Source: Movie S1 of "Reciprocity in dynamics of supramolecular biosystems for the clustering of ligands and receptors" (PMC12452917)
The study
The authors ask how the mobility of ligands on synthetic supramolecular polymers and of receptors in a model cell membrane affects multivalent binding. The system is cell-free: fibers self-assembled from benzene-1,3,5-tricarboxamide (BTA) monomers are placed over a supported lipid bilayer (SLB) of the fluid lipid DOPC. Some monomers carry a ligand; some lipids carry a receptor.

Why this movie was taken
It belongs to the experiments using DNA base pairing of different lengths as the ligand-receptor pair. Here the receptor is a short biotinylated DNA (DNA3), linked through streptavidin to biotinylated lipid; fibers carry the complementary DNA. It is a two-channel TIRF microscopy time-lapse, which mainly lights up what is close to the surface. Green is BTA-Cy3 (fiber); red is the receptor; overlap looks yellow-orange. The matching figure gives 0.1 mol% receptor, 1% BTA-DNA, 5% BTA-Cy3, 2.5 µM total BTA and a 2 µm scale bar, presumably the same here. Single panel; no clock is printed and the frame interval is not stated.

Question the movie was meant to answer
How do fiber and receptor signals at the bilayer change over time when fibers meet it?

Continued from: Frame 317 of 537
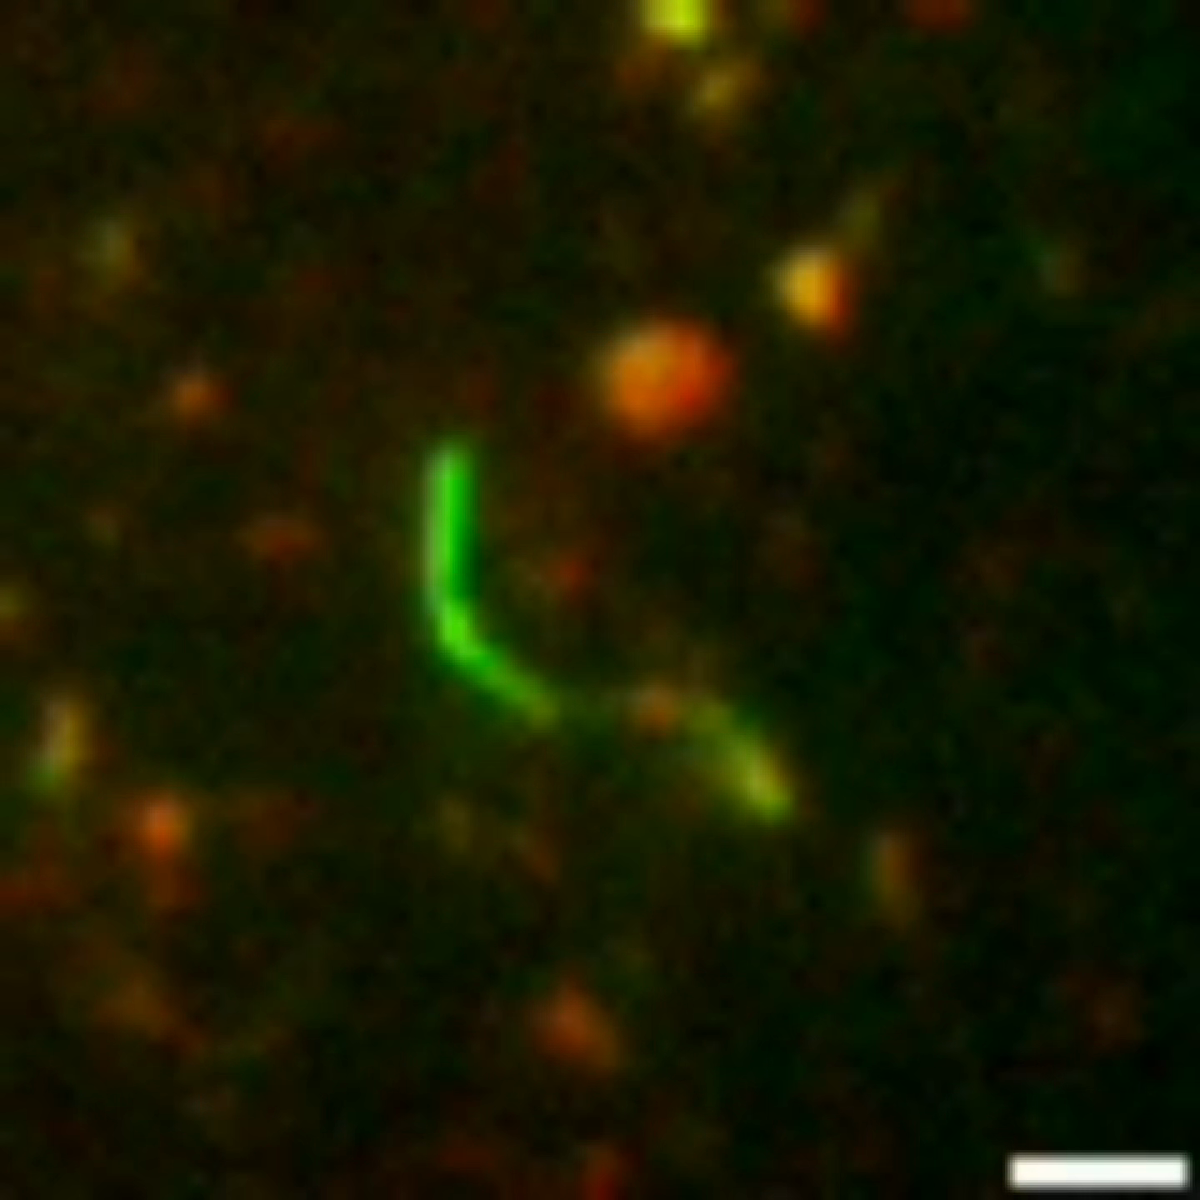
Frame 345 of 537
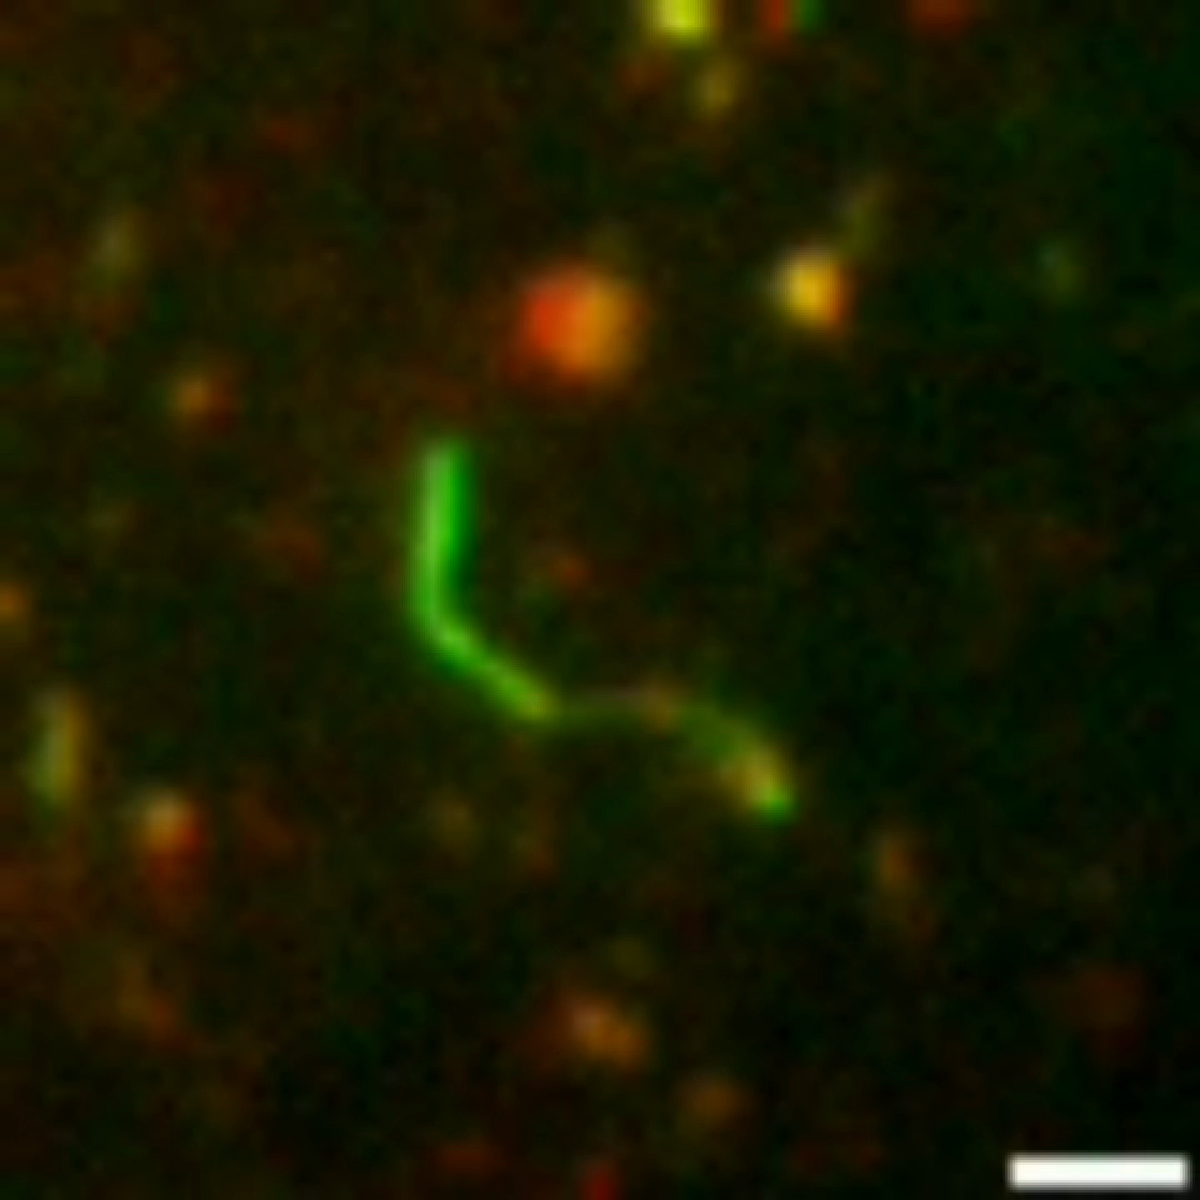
The long fiber's outer arm is staying down beside the bilayer, strengthening the case that contacts have spread past the bend. Over the interval it keeps nearly the same curved course to the tip, with only small sideways shifts and brief tip blurring, where it once swung away into haze. The arm shows a faint receptor tint along one flank and a dark flank opposite, which is a channel offset: across the arm's full width there is no sustained receptor gain. Recruitment under the arm therefore still lags well behind close approach. The receptor spot at the bend is weaker than when it appeared but remains, and the inner contacts hold.

The receptor-rich body drifts about 1.2 µm, so my suggestion that it had settled was wrong. Its Cy3 rim changes sides while some Cy3 keeps overlapping the disc, fitting motion between exposures plus carried fiber material or bleed-through. The body passes near the arm's tip without visible capture.

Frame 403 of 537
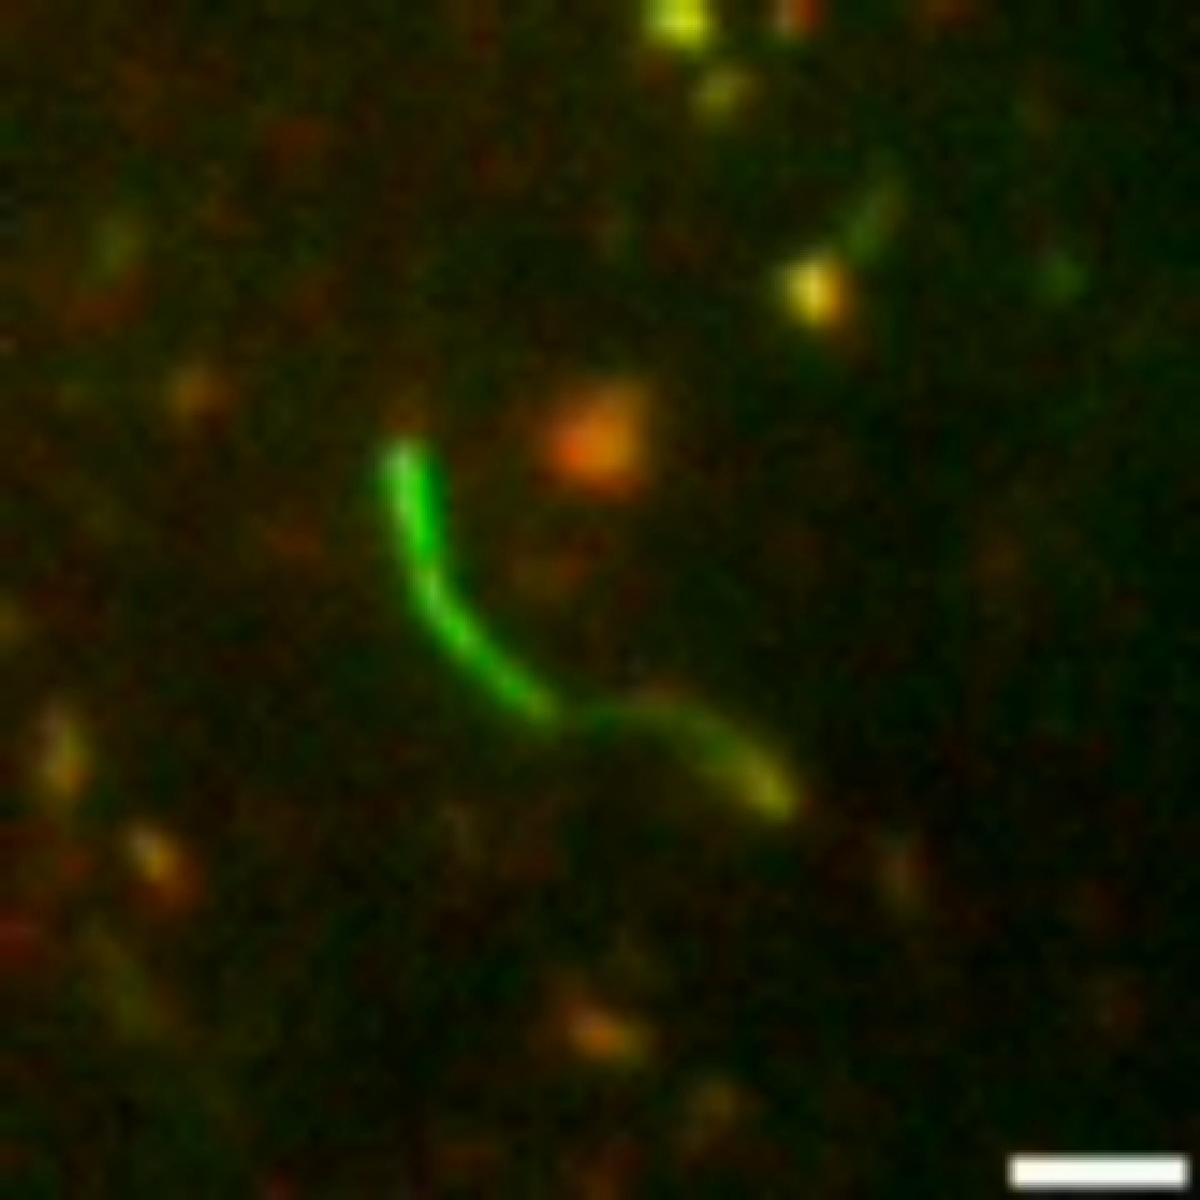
The long fiber's outer arm slides sideways without lifting, and its tip probably gains a contact of its own. The arm stays sharp to its tip, which shifts outward by about 0.5 µm, half of it early and the rest gradually, while the elbow within the arm opens into a smooth curve. A bend relaxing this way suits a semiflexible polymer easing out of strain. In a fluid bilayer, DNA3 tethers could drift with their lipids and let it do so while staying down, although an unpaired arm lying near the surface might look the same.

As the tip shifts, a faint receptor spot appears at it and stays; by the end the tip hardly wavers. New duplexes at the tip would explain both, but the spot is weak enough that channel offset could add to it. The arm between bend and tip still gathers no clear receptor. The inner half keeps its course, though receptor at its midpoint and bend looks dimmer, perhaps from bleaching.

The receptor-rich body lingers, then moves about 1.3 µm alongside the arm and becomes less round, with no visible capture.

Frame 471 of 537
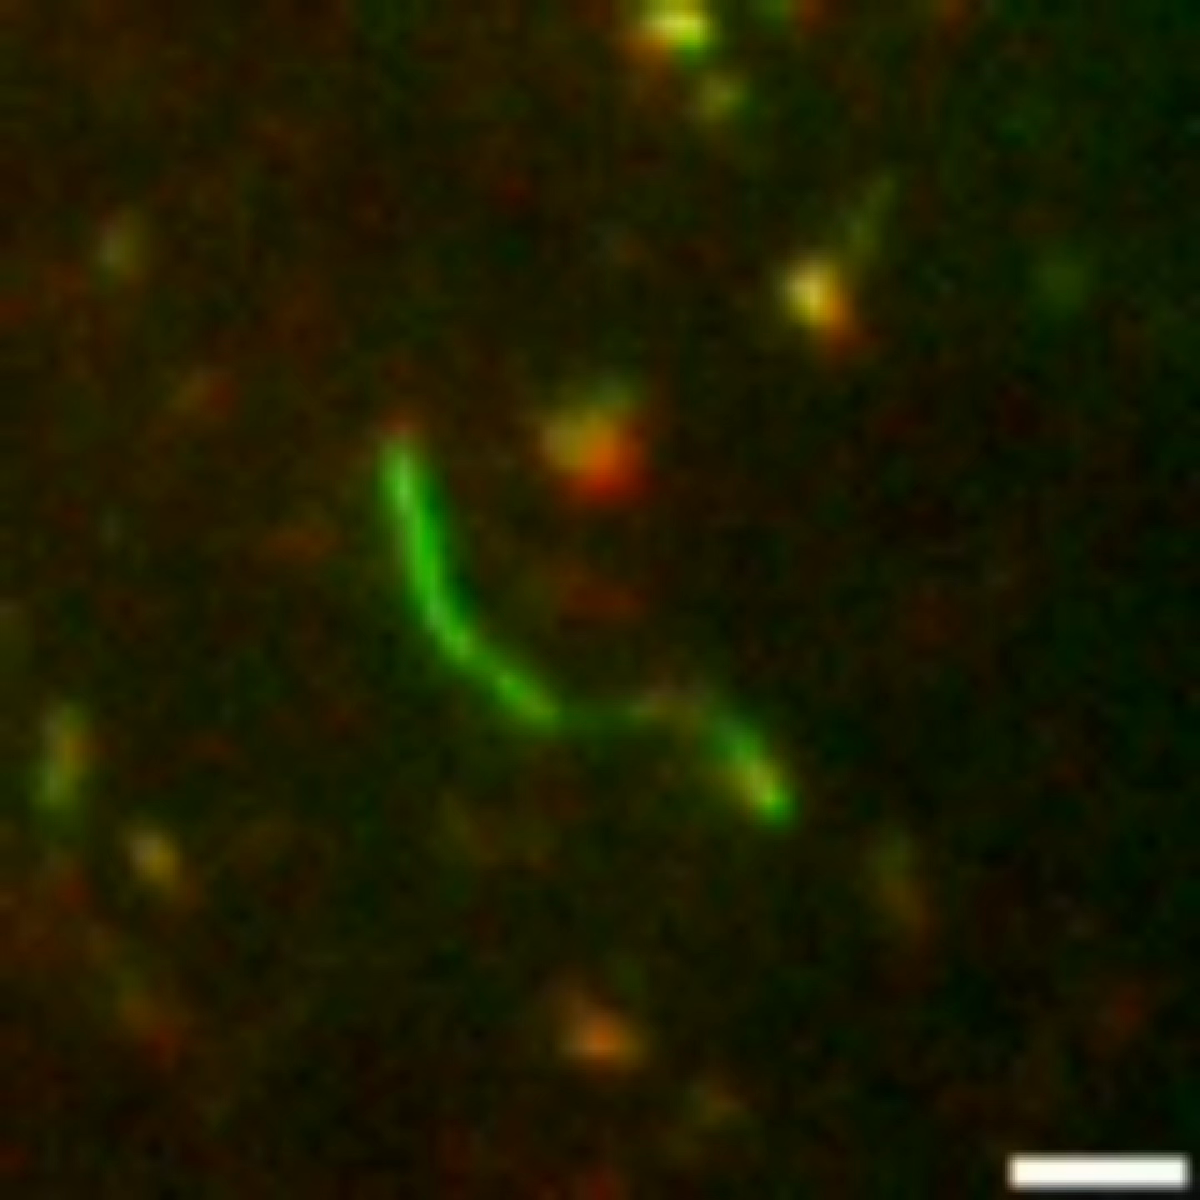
The long fiber now holds almost still along its whole length, as though its last free part has been captured. The sideways sliding has stopped and the tip wavers by less than 0.1 µm. An arm held only at its inner half should keep fluctuating at the tip, so contacts near the tip are likely. A faint receptor spot stays there, while the arm between it and the bend shows no net receptor; confinement near the surface could also damp the motion.

The arm still ends in an abrupt step to the dim inner stretch, about 3 µm from the tethered end, and that step does not move. It is not the edge of recruitment, because receptor marks both sides of it. Energy transfer from Cy3 to receptor dye could dim the inner stretch, but the receptor-rich end stays bright, so uneven dye loading or two joined fibers remain possible. Receptor signal fades slowly along the fiber, more likely from bleaching than unbinding, since the fiber stays put.

A faint receptor patch inside the fiber's curve flickers and shifts without joining the arm. The larger receptor-rich body wanders within about half a micrometre, its Cy3 still offset from its receptor; it may be loosely held, but not visibly by this fiber.

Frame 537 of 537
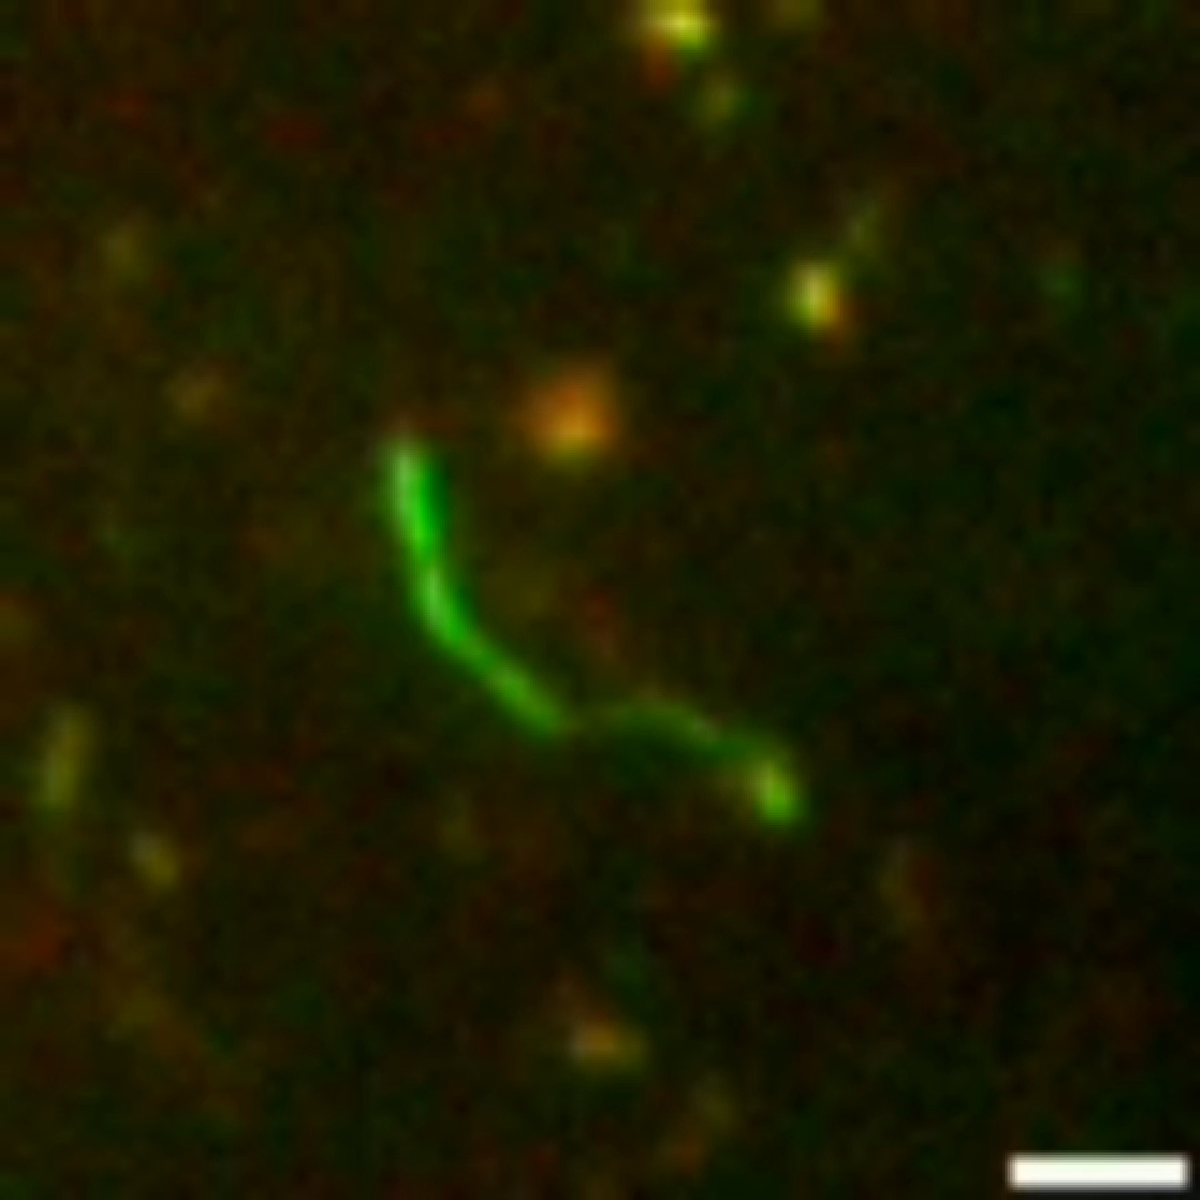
The long fiber ends the movie held at the bilayer along its whole length, with receptor at separate points rather than as a line under its outer arm. The arm keeps its curve, its tip stays within about 0.1 µm, and a faint receptor spot remains at the tip. Stable attachment has clearly outrun detectable recruitment along the arm. DNA3 duplexes too few to see, between anchors at the bend and tip, remain the likely hold, but they are unproven.

The inner stretch is less rigidly pinned than I described: late on, its second bend near the tethered end relaxes into a smoother arch, shifting about 0.2 µm. Contacts that break and re-form, or tethers drifting in fluid lipid, could allow this. Cy3 there becomes slightly clearer as the receptor tint fades, as acceptor bleaching would predict if energy transfer dimmed it. The compact spot argues against that as a full explanation, since it loses about a quarter of its receptor signal without its Cy3 rising.

Receptor fades at the fiber's end and other clusters too while their Cy3 persists, favouring bleaching over unbinding. The receptor-rich body moves only about 0.6 µm. Its receptor dims while its Cy3 does not, so some of that Cy3 is probably carried fiber material rather than bleed-through.

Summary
BTA fibers carry DNA ligands that can pair with DNA3 receptors drifting in a fluid bilayer. Each short duplex should be weak, so lasting capture probably needs several at once; in SV40 binding to a mobile membrane receptor, about four or more were needed and receptor diffusion mattered most at low density (PMC3828148). At frame 1 the receptor is diffuse, and an early fiber or cluster leaves without binding by frame 17. From about frame 60 to 100 receptor gathers into clusters, strongly at the compact fiber spot but also where there is little Cy3. A long fiber meanwhile touches down and lifts. Its end is held at an existing receptor cluster from about frame 100, and that cluster grows beneath it. The fiber then lies across two more existing clusters, and at about frame 165 its inner half settles into a fixed course with a weak receptor line joining them. Receptor appears at the bend at about frame 274, and ten frames later the outer arm stops swinging and stays down. Its tip shifts by about 0.5 µm, gains a faint receptor spot at about frame 355, and is nearly still by about frame 400. This suggests end-first capture that zips outward from anchor to anchor. Receptor signal fades late at persisting Cy3 spots, probably through bleaching.

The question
Cy3 changes from swinging haze to a sharp, still line, in steps from the tethered end outward (frames 100, 165, 284 and 400). Receptor changes from diffuse to patchy. It roughly doubles at the end after capture, forms a weak line along the inner stretch, and appears at the bend just before the arm settles, so contact and recruitment do go together. But the first receptor spots under the fiber were there before it, which means the fiber partly finds clusters rather than making them. The outer arm between bend and tip stays down without clear receptor. Without a frame interval, rates cannot be given, and one long fiber without a non-complementary control cannot attribute the binding to DNA pairing.

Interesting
1. The outer arm settles about ten frames after receptor appears at the bend (frames 274–284), yet gathers no receptor line itself. A few unseen duplexes, nonspecific adhesion or confinement between anchors could hold it. I am fairly sure of the order and unsure of the cause. Non-complementary DNA, a competitor strand and single-molecule receptor imaging would separate these.

2. Receptor clusters form across the field, some with little Cy3, before the long fiber is held. Small fibers, streptavidin aggregates or bilayer defects could seed them. The same bilayer imaged without fibers, and with unlinked streptavidin, would show which.

3. The inner stretch is about a third as bright in Cy3 as when it landed earlier, and keeps an abrupt boundary with the arm (from about frame 165). Energy transfer fits poorly, because the receptor-rich end stays bright and the compact spot's Cy3 does not rise as its receptor fades. Uneven dye loading, two joined fibers or dye orientation could explain it. Cy3 lifetime imaging and a labelled ligand would help.

4. A receptor-rich body, about 1.4 µm wide when disc-shaped, wanders past fibers and becomes less mobile (frames 214–537). It is probably a vesicle or aggregate. Its Cy3 rises at about frame 300 and persists as its receptor dims, so it may carry fiber material. A lipid dye, axial imaging and single-label controls would test this.

